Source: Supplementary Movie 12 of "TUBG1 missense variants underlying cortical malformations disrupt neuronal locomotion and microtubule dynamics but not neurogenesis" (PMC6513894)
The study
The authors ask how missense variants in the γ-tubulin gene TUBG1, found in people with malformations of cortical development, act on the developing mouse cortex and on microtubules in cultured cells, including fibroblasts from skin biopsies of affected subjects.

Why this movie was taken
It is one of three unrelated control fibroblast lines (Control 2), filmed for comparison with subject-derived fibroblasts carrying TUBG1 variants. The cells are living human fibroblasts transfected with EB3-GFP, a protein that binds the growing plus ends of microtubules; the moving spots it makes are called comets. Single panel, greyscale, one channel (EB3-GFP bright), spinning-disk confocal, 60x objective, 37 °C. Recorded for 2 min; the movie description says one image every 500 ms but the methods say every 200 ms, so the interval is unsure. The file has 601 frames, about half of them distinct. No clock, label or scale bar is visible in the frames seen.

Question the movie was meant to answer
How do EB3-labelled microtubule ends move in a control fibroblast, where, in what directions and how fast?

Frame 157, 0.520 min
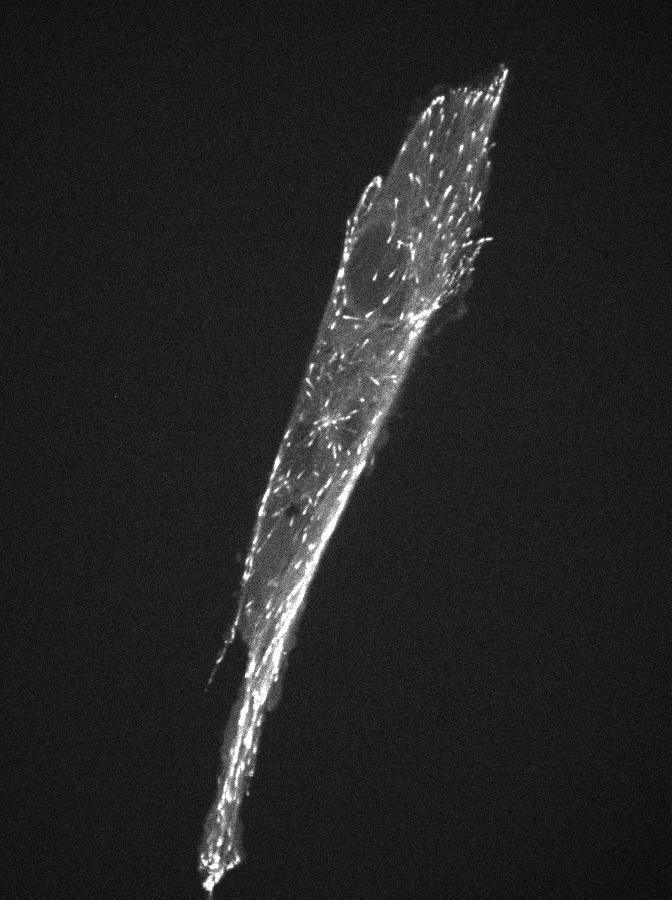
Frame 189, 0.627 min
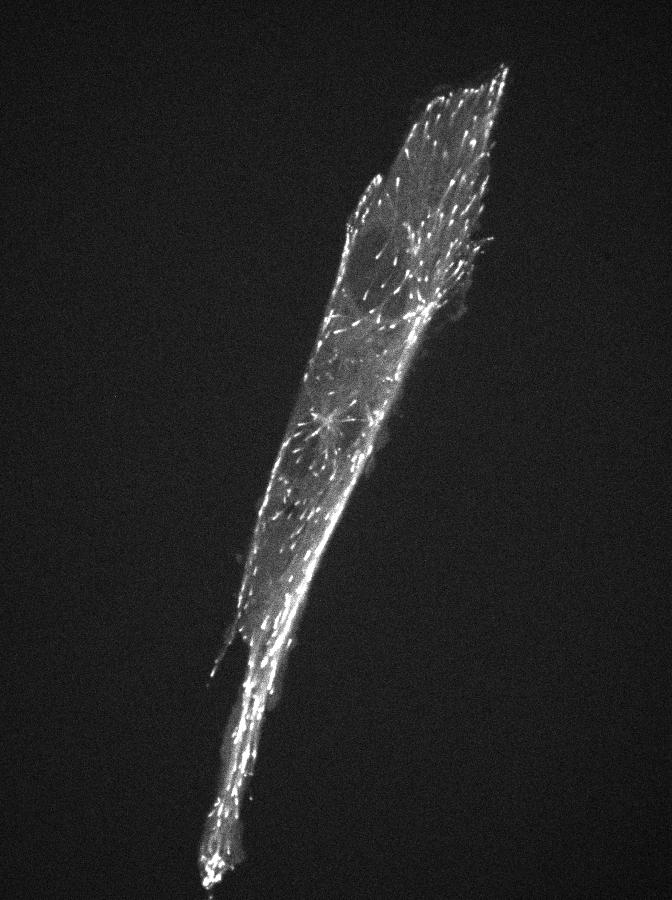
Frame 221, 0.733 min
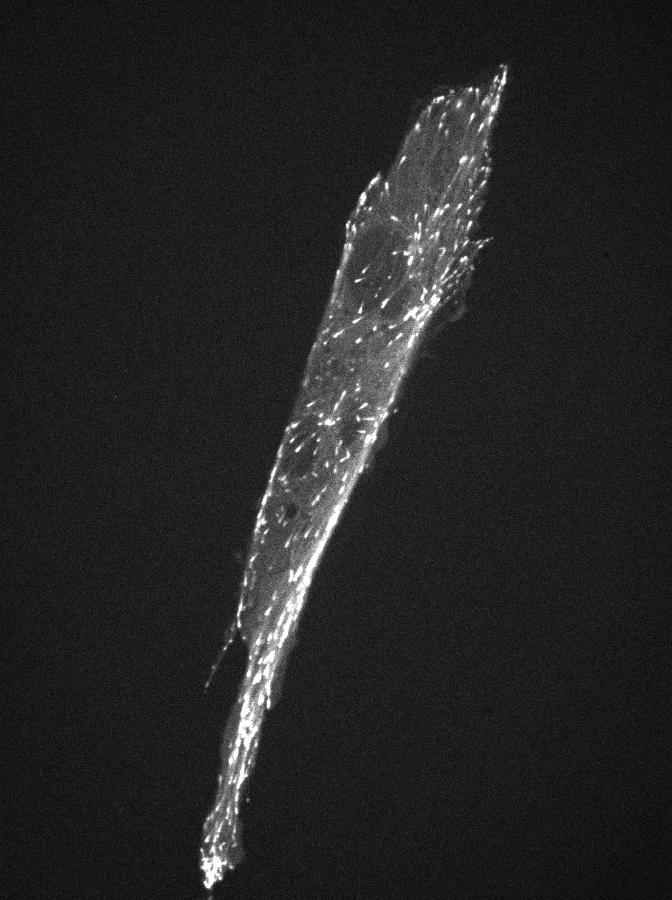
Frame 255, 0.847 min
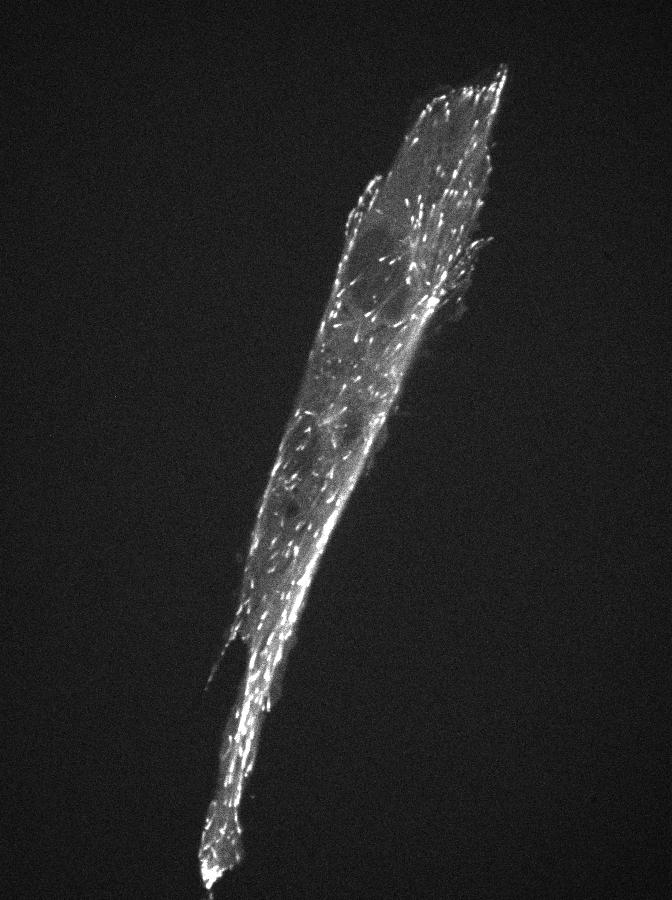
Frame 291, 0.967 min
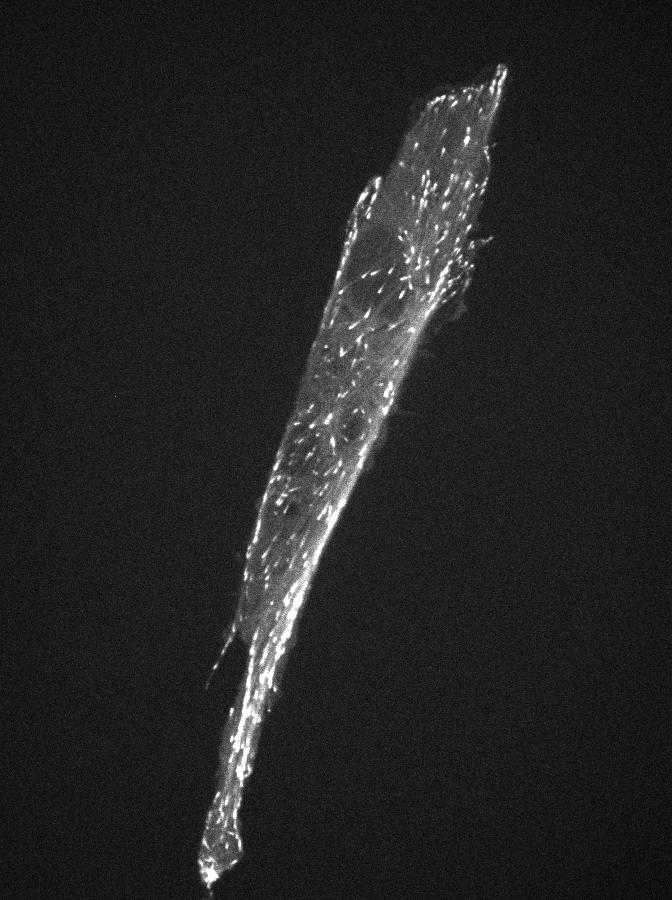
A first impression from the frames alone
One interphase fibroblast runs two fixed radial sources of growing plus ends, each feeding a different part of the cell. Seen: EB3 comets repeatedly leave an unmoved mid-cell point. They also leave a second site beside the nucleus, which is visible as a star by 0.73 min and as a radial aster at 1.06, 1.20, 1.30 and 1.60 min. Spokes still converge on each site when its comets are few. The flank site supplies the broad end, the nuclear surface and an oblique route; the mid-cell site supplies the tail half and the cytoplasm toward the nucleus. Known: fibroblasts usually have one centrosomal aster, and Golgi membranes can nucleate microtubules through γ-tubulin. Inference: one focus is the centrosome and the other a Golgi-like or acentrosomal site, or the two centrioles or centrosomes are widely separated. This matters for a γ-tubulin study because a variant could affect the two sites differently.

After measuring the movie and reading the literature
Two microtubule hubs, probably in two touching cells
In this one movie growing microtubule ends really do spread from two lasting points, but what looks like an internal cell edge, free cell tips and a second set of nucleus-like shapes suggest two touching fibroblasts with one ordinary hub each, which no marker in the movie can prove.

What cannot be tested comes first. Nothing filmed marks the membrane, DNA or centrosomes, so whether the outline holds one cell or two is inferred, and the one overlap test available, a brightness step across the suspected border, came out against it.

A resting fibroblast normally has one radial microtubule hub, at its centrosome. The first reader saw two in one long control cell and suggested a centrosome plus a Golgi-like site, or two parted centrosomes.

The two hubs are real in this outline (1 of 1). A blind search for places that comets leave in all directions gives two strong peaks, mid-cell (0.68) and nuclear flank (0.59); the next is 0.27 and all 15 shuffles stay at or below 0.14. Both last throughout, the flank weaker at first. Far more comets leave than enter (119/15 and 93/14), and four tracks pass through each, so through-traffic does not explain the flank. The flank source is looser, and line fits alone are not specific.

The premise of one cell is doubtful. An oblique bright line under the nucleus behaves like a cell edge: descending comets follow it and stop at its tip, and downward crossings fall from 43 to 9 over 70 pixels. Upward comets pass the nucleus only in two side streams, and some end in a finger, parted from the broad end by a cleft, and in right-hand spikes. Two dark bodies beside the mid-cell focus match the nucleus in EB3 haze, unlike a vacuole. I infer two touching fibroblasts with one centrosome each (about 70%).

Several results weaken this. Brightness does not step at the line; one lower dark body has as many comets as cytoplasm; the nucleus itself could thin the middle traffic; and some right-stream comets head towards the broad end, uncounted. One binucleate cell is about 18%, one mononucleate cell with two sources about 8%.

No other fibroblast movie (0 of 4) shows two comparable hubs in one cell. In movies 14 and 15 the two leading peaks lie in different cells, though the second peaks are one-sided; in 11 and 13 the single peak is weak.

The paper measured comet speed and describes arrays emerging from centrosomes; the parts read do not mention two foci. Separated centrosomes are known and so are non-centrosomal fibroblast microtubules. The finding says nothing yet about gamma-tubulin; it warns only that this one control outline should not be counted as one cell without a marker.

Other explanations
(a) One cell with two nuclei or a split nucleus and a centrosome by each: about 18%. For: nucleus-like areas beside both foci, no brightness step. Against: edge-like line, tip and cleft.
(b) One cell, one nucleus, with split centrosomes, or centrosome plus Golgi-like site: about 8%. For: looser flank focus; the lower dark bodies are not proven nuclei (comet density in one is cytoplasm-like); Golgi nucleation is established knowledge. Against: separation far above that of linker-deficient RPE1 cells (mean 2.5 um, rarely above 3.5 um; up to 10-12 um with nocodazole); edge-like line.
(c) Flank focus is microtubules passing through: about 3%. Against: 93 out / 14 in, 4 through-tracks; 6/8 sectors outward. For: loose back-tracking.
(d) Drift, repeats or noise: about 1%. Against: checks.

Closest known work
Nearest opened: PMC6698575 (passages), EB3 in 3T3 fibroblasts, centrosome-born versus non-centrosomal microtubules; same kind of cell and probe; the passages mention cells with one or two centrosomes but show no two distant asters. PMC4441491 (passages): loss of the centrosome linker in RPE1 separates centrosomes to 2.5 um on average, and considerable separation gives two Golgi stacks; same idea, far shorter distance, different cell. Listings only: PMC4113106 and PMC4074188, Golgi and other non-centrosomal nucleation; PMC7290758, Golgi-centrosome association through the cell cycle. Left as new: nothing under the best reading; only an unproven single-cell case under rivals (a) and (b).

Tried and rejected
Velocity-shuffle null and grid search for more foci: two strong peaks only. Pass-through explanation of the flank: rejected. Back-tracked line fit: not specific, as control places fit similarly; dropped as proof. Brightness step for overlap: absent, counted against the two-cell reading. Comet density in the dark bodies: mixed, counted against their being nuclei. One multi-movie script returned nothing, rerun as checks. Four searches on separated, binucleate or extra centrosomes gave no closer match. Not run, allowance spent: counting right-stream comets that enter the broad end; viewing Supplementary Fig. 5.

